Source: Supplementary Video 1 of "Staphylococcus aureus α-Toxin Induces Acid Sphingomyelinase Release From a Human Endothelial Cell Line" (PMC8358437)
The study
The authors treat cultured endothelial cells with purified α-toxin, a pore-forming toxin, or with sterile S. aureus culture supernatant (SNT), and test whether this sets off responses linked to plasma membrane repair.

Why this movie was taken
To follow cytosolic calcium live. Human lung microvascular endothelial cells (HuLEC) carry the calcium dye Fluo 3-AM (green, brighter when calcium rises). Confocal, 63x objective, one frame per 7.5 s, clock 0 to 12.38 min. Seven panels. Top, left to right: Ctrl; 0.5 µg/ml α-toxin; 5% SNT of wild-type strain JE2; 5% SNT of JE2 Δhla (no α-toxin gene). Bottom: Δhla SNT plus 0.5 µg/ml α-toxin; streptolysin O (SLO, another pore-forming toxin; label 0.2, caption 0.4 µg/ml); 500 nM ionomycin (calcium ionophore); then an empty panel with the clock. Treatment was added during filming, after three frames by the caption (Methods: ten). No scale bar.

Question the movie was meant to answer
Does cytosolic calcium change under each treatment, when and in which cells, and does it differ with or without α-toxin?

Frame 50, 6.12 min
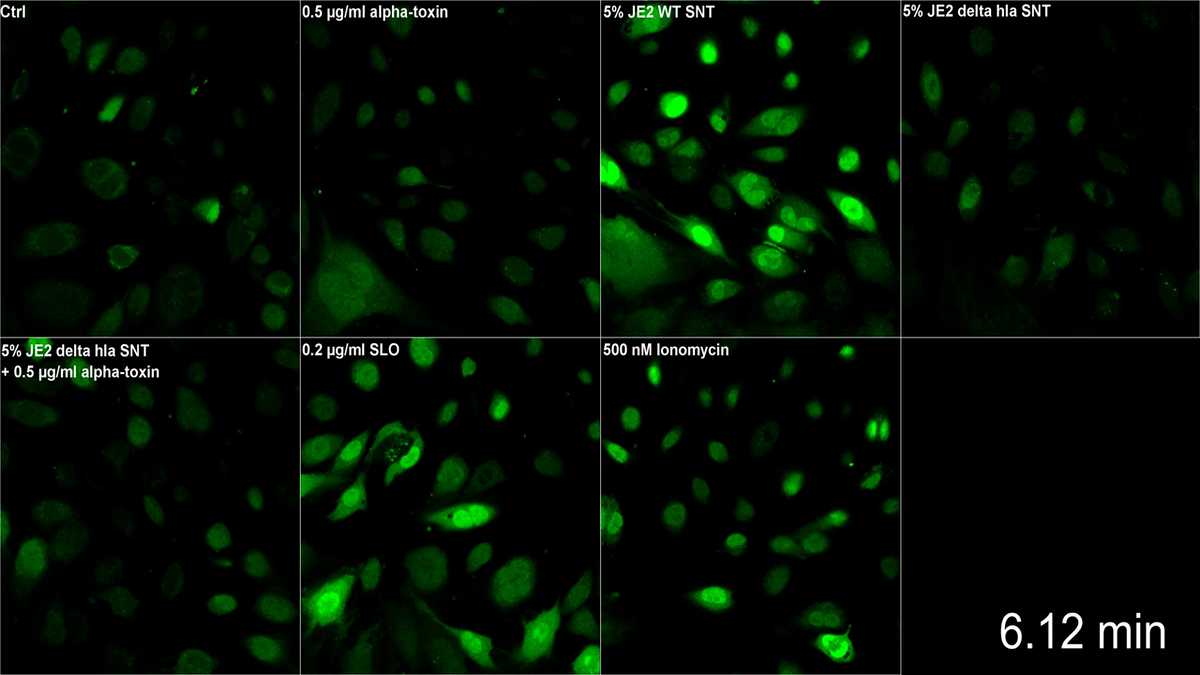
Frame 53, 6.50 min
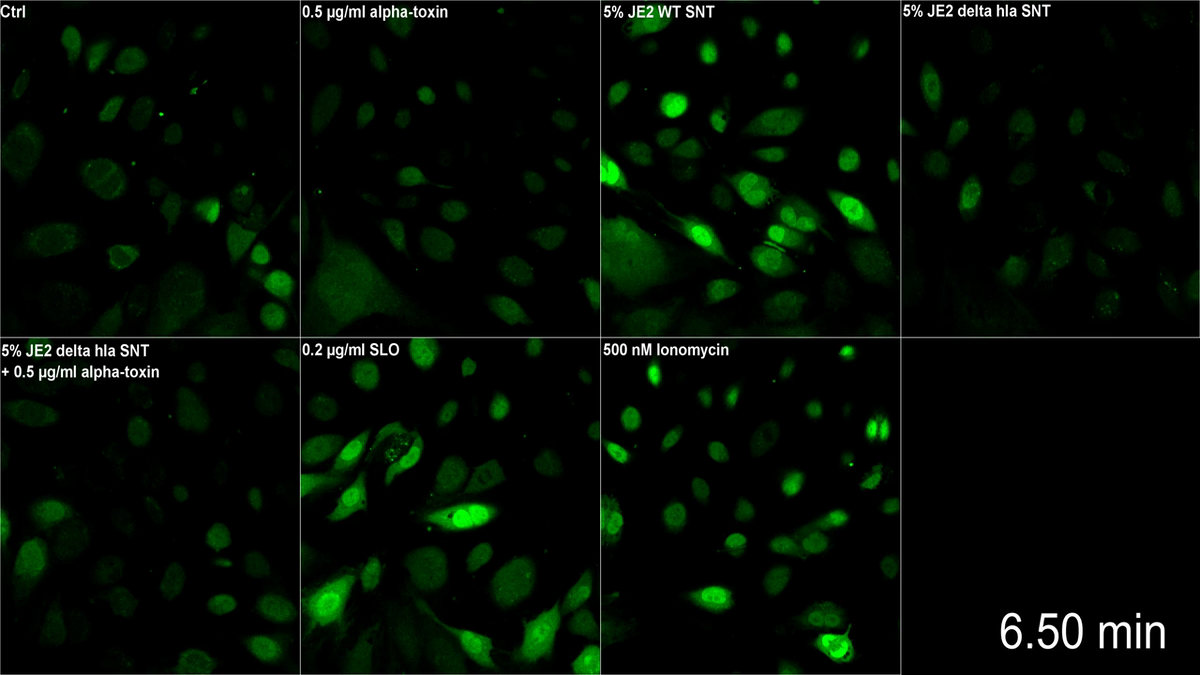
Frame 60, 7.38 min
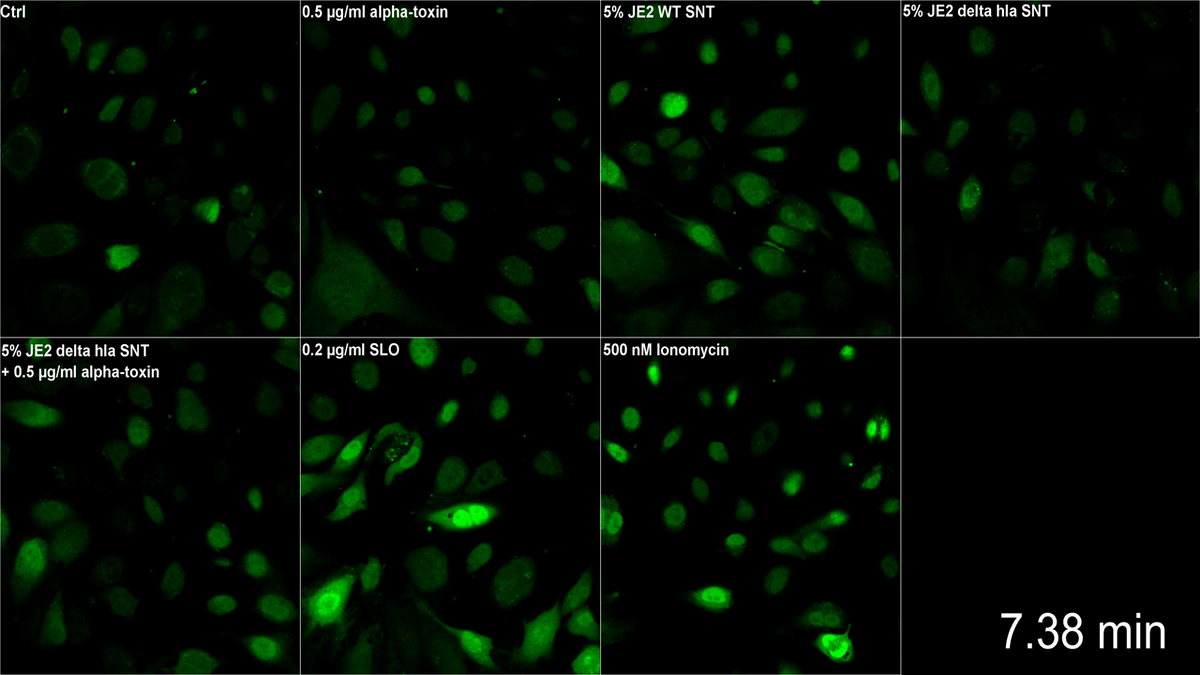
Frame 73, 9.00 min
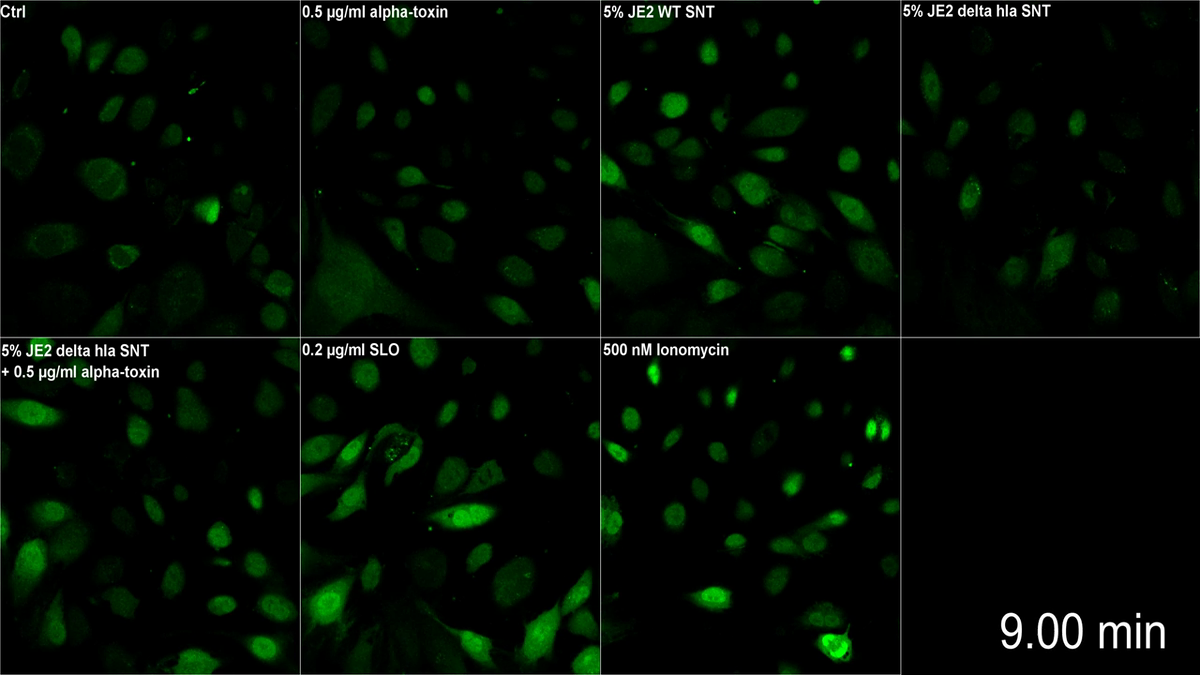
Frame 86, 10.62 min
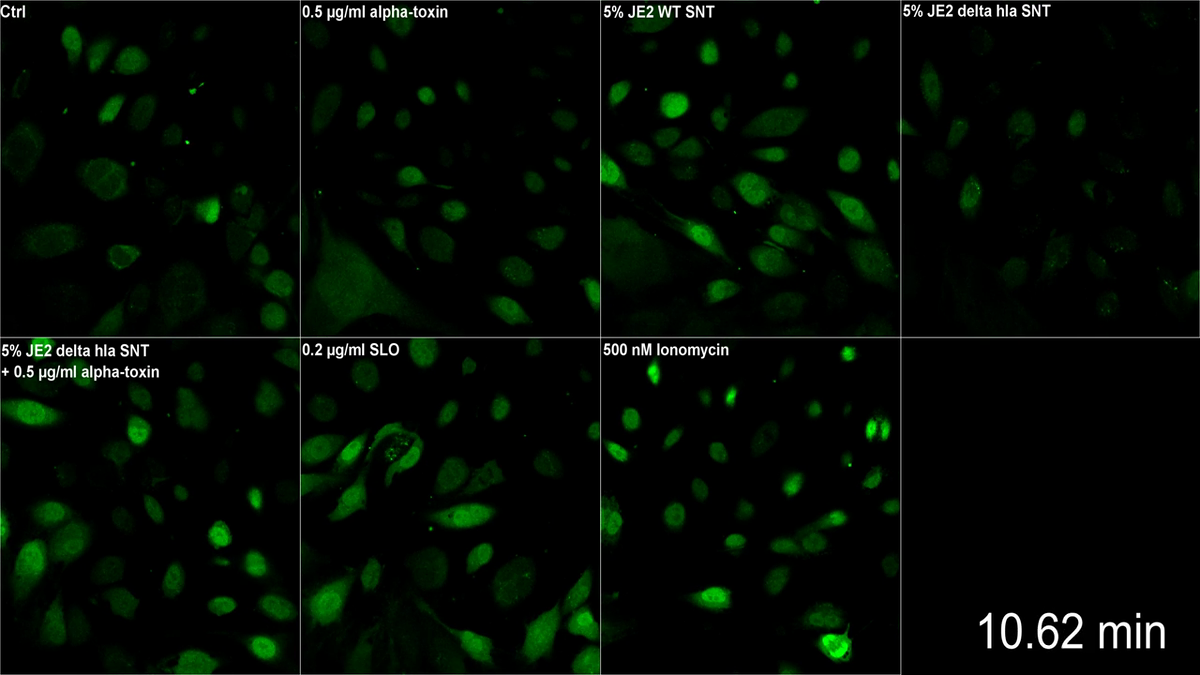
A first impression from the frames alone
Spontaneous calcium flashing disappears after the toxin-associated rise and does not return. Seen: control cells keep flashing to the last frame and Δhla cells flash into the last minute, whereas α-toxin cells from about 6 min and wild-type supernatant cells from about 7 min stay nearly flat although still visible. The add-back field loses its flashes as it fills to a plateau by about 10.6 min. α-Toxin cells are silent near their starting level, so a high plateau hiding flashes cannot explain that field. Inference: the ER stores, IP3 production, ATP supply or membrane potential may stay disabled after bulk calcium has normalised, a functional injury that mean fluorescence would miss.

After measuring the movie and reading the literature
Toxin-hit vessel cells stop flickering with calcium
In two of three filmed fields given a staphylococcal pore-forming toxin, lung vessel cells surge with calcium, settle, and then nearly stop their normal flickering for the last five to six minutes, while most untreated cells and cells given toxin-free bacterial fluid keep flickering; the cause is untested.

What cannot be tested here comes first: one field per condition, no agonist or store test, no voltage, ATP or ratiometric measurement, and only five to six silent minutes. "Does not return" means not by 12.4 minutes.

Cultured lung endothelial cells flicker: single cells brighten for a few frames and dim again. In frames 61-100, 20 of 27 α-toxin cells and 30 of 33 wild-type supernatant cells made no transient, against 2 of 31 control and 5 of 32 Δhla cells. Silence sets in around the main rise, after both fields had flashed at control rates or above. Dimness does not explain it: control transients shrunk to a tenth are still detected several times more often than native events, and brightness-matched cells agree. 

The third α-toxin field speaks against a general claim. In add-back, 31 of 34 cells flashed in frames 61-100 and 21 of 34 after frame 85, although weaker. Δhla flashing also declined. And the toxin fields began calmer than control. Paired with their own start, α-toxin and wild-type cells still became significantly flatter, while add-back and SLO cells did not.

The other panels bear on mechanism without settling it. Ionomycin gives equally flat traces (27 of 30 silent). Among cells with a similar rise, 23 of 29 SLO cells still flash, against 5 of 20 α-toxin and 3 of 28 wild-type cells. A large surge is thus not enough; a lasting leak fits. Slower removal of α-toxin pores than of SLO wounds is established knowledge, not tested here. Add-back is the hardest fact for this view.

The first reader assumed calcium had normalised. Troughs ended at or above their start in 18 of 27 α-toxin and 30 of 33 wild-type cells, but in no control or Δhla cell; Figure 1C, four experiments, also settles above its controls. If fading is alike everywhere, toxin cells stay raised. Yet add-back and SLO cells are raised too and flash, so level alone is no cause. Store loss, depolarisation and ATP loss remain open: α-toxin lowers ATP and mitochondrial potential in airway cells, and mitochondrial depolarisation suppresses endothelial release. A reversible lull is a rival, since add-back cells went quiet in frames 21-30 and resumed.

The paper averages cells; I found no mention of flashing. LDH release was low, but wild-type supernatant damages monolayers. New, within open-access coverage, is the per-cell loss of transients. Deciding experiment: histamine or thapsigargin at 8-10 minutes, ratiometric dye, replicate dishes.

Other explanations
(a) First reader: stores, IP3, ATP or voltage disabled after calcium has truly normalised, about 22%. For: raw α-toxin mean is 0.88 of start. Against: control troughs are about half of start, so normalisation is unproven; and nothing in the film measures these four quantities.
(b) Reversible quiescence, desensitisation or exhausted paracrine ATP after a large synchronous response, about 18%. For: add-back cells were quiet at a low level in frames 21-30 (0.14 per cell-min) and resumed at 1.1, so quiet at low calcium can be reversible; only five to six silent minutes are filmed. Against: no return in α-toxin or WT by the end, and most rise-matched SLO cells flash.
(c) Field differences in spontaneous activity, about 12%. For: toxin fields were quieter at the start, one field per condition, and the third toxin field did not go silent. Against: paired fall below own start, and 1.0-1.65 events per cell-min in both fields shortly after addition.
(d) Artefact (dimness, focus, saturation, dye loss, death), about 3%. Against: injection and brightness matching, sharpness recovers, late toxin troughs do not fade (0.97 and 1.04 from frames 61-75 to 86-100), low LDH. For: WT supernatant at 10% visibly rounds cells and breaks junctions in Supplementary Figure 7, exposure time not in the caption, so early injury is not excluded.

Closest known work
Nearest, opened: PMC8358437, same recordings; reports the mean rise and its dependence on α-toxin. What is left as new: the per-cell loss of transients after the rise in two fields, and the SLO contrast at matched rise.
PMC5198559 (opened): α-toxin on airway epithelium lowers ATP, loads mitochondria with calcium and reduces their potential to 60-70%; candidate causes, but other cells, higher dose, longer times, no transients in the passages read.
PMC6891240 (opened): H2O2 reduces spontaneous calcium events in intact endothelium, and mitochondrial depolarisation inhibits IP3-evoked release; same outcome without toxin. 
PMC9363592 (opened): pneumolysin raises Fluo-4 calcium in HULEC5α; no transient analysis found. 
PMC4385656 (opened): review, listeriolysin O triggers oscillations; opposite direction. 
Abstract only: PMC4748038, Shigella reshapes host calcium responses; PMC7895973, calcium peak marks membrane-hole closure. 
Ten searches of open-access titles and abstracts found no report of α-toxin silencing spontaneous endothelial transients; that is limited coverage.

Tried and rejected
Drift, repeated frames, saturation: none that matters. Dimness hiding flashes: rejected by injection and four brightness windows, though in the dimmest window (5-20 grey) only 5 of 9 α-toxin cells have CV <0.05. Initial quietness as the whole cause: not supported by paired tests, but it weakens before-after event contrasts. At the loosest threshold (dF/F 0.05, 0.5 grey) late α-toxin reads 0.77 against Ctrl 1.69, mostly near the noise floor. Dose effect of rise within a field: none (rho -0.12, p 0.55; 0.22, p 0.23). Late CV in α-toxin tracks dimness (rho -0.83); one bright cell (cell 5, CV 0.25) truly still flashes. Add-back level against flashing across cells: no relation, so masking by a high plateau was not supported. Raised trough as the cause: add-back and SLO cells have it and flash.

